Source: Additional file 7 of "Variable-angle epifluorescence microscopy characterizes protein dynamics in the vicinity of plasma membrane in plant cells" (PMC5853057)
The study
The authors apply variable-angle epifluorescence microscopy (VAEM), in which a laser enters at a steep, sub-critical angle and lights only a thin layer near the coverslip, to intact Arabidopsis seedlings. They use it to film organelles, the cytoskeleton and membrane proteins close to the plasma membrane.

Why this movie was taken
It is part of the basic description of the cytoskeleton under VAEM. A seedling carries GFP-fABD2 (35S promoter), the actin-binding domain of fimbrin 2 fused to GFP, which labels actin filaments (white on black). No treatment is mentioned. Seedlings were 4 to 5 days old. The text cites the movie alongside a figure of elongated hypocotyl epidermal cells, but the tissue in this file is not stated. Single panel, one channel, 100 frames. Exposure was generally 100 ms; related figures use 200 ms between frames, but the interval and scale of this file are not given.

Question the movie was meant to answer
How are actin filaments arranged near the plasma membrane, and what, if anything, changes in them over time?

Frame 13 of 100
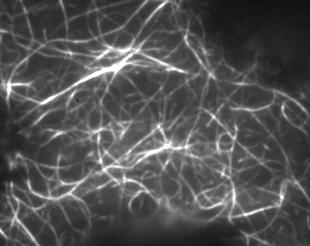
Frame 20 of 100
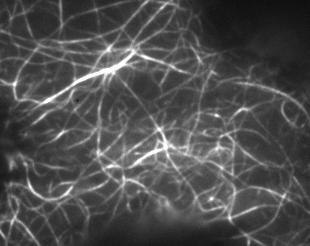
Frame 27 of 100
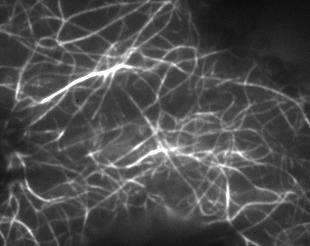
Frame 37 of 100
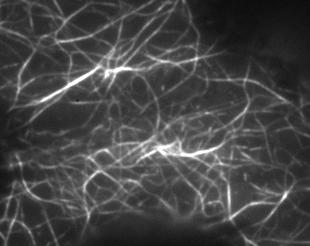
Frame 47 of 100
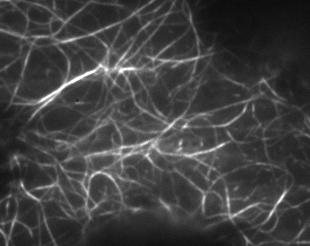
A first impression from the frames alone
A central convergence site persists although nearly all its strands are replaced. Seen: bundles converge in roughly the same central area at frames 12-37, 47-63, 77-83 and 91-97, while the diagonal link, smooth arc, central track, compact star, mesh and long diagonal come and go. The exact hub shifts and sometimes splits in two. At frame 100 the convergence is largely dispersed. Inference: something outside the individual filaments, such as an ER-plasma membrane contact, an organelle or a cytoplasmic pool beneath, could repeatedly organise actin here. A self-reinforcing hub, where dense actin captures passing strands, would look the same. The summary highlights persistence at the upper bend and lower-right elbow, but not this busier site, which is away from the dark margins.

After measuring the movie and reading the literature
A crowded actin crossroads outlasts its changing strands
In the one plant cell filmed, a patch a few micrometres wide stayed crowded with converging actin strands for about 20 seconds while the strands were replaced, but it was hardly more star-shaped than its crowding predicts, and the rest of the cell also kept its pattern of dense and sparse areas.

What organises this site cannot be tested here: there is one cell, one actin movie and no second marker. What the movie does show is a contrast between quick strands and a slower pattern.

Actin strands near the surface of this cell are remade within seconds. The fine image loses half its correlation in about 10 frames, and the directions from which strands reach the central site are unrelated after about 40. Stills of this field in Fig. S4 put those intervals near 2 and 9 seconds (matched by eye).

The central patch nevertheless stays busy. Its brightness is in the top tenth of the cell in 10 of 10 blocks, and none of 300 shifted surrogates matched its brightness or its arm count. Using only four well separated moments gives the same answer (p=0.002-0.006). Weaker measures do not all agree: junctions p=0.07, skeleton p=0.057, normalised ridge strength not significant. The focus wanders about 1 by 2 micrometres and splits, so it is an area, not a point.

The first reader's own refutation was that crossing is no greater than density predicts. Density explains about nine tenths of the spatial variance in mean arm count, with the hub at most about one standard deviation above. Frame by frame the excess averages 0.53 SD and is negative in 3 of 10 blocks. That is weak support for any special organiser. The upper site scores as high. Most tellingly, the coarse density pattern of the whole cell persists: its correlation at 80 frames is 0.41, and 0.38 with both hubs removed, when fine texture has fallen to about 0.05. The hub is the peak of a pattern the cell keeps, and does not stand apart from it.

Why the pattern lasts is open. Strands merge onto others, and the paper describes zipper-like bundling. Background at the hub is 1.5-2.2 times the cell median, which suits thicker cytoplasm, an organelle, mesh blur or uneven illumination alike; Additional file 1 says VAEM depth varies across a field. A fixed membrane contact fits least well, though NET3C is a real actin-binding contact protein.

The paper prints the site without remark. The nearest opened work reports local actin-rich domains, and I found no measurement of a site outlasting its strands, from a search of open titles and abstracts only. ER, nuclear or plastid markers, actin washout and more cells would decide.

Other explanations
(1) Thicker cytoplasm or an organelle below, about 25%. FOR: background between strands is 1.5-2.2 times the cell median at the hub in every block, and its 5th-percentile-in-time intensity is at percentile 0.996; dividing by background removes the ridge excess. AGAINST: blur from a dense mesh gives the same haze; no organelle outline seen. Untested: no second marker.
(2) Fixed molecular anchor, e.g. an ER-plasma membrane contact with NET3C/VAP27, about 5%. FOR: NET3C binds actin at such contacts. AGAINST: the focus wanders 1-2 um, splits and relocates. Untested: no ER label.
(3) Optics (closest contact, uneven illumination), about 10%. FOR: mid-face position, raised background, cell-wide coarse memory; Additional file 1 says illumination depth varies across a VAEM field; at the sensor-equivalent position the microtubule movie is also bright (77, peak 78, median 50). AGAINST: arms survive contrast normalisation; a second hub elsewhere.
(4) Chance persistence of a site picked after viewing: unlikely for intensity, arms and density, not excluded by junction counts (p=0.07); one cell.

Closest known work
Nearest opened: PMC3709099 (ARP2/3 in pavement cells; by passage): ARP2/3 puncta on broader, diffuse domains of strong actin. Same: local actin-rich domains. Differs: no test of a site outlasting its strands in the passages read. Left as new: a measured comparison, in 1 cell, of fast strand turnover with slow coarse density.
PMC5853057 (source, opened): same movie; turnover and zippering, not site persistence.
PMC12127668 (NET/VAP27 review; by passage): NET3C nexus, the proposed mechanism; no such hub test seen.
PMC13280191 (cortical array model with VAEM GFP-fABD2 data; by passage): sparse, randomly distributed array; no hub in the passages read.
PMC5368923 (kymogram method; by passage): lifetime and lateral mobility, long-lived bundles in fh1; not site persistence.
PMC5316839 (stars and asters in HeLa), PMC5708734 (animal cortical actin clusters): abstracts only.

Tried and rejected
Radial-alignment map: dominated by borders and straight bundles, missed the visible star; dropped. Segment-scrambling surrogate: lost over half the local density (0.135 to 0.053), so its large apparent excess is invalid. Microtubule movie as the same cell: best alignment (62, 44; r=0.75) is broad and does not establish it. Claim of a hub with more convergence than density gives: mean +0.53 SD, negative in 3 of 10 blocks; not kept.

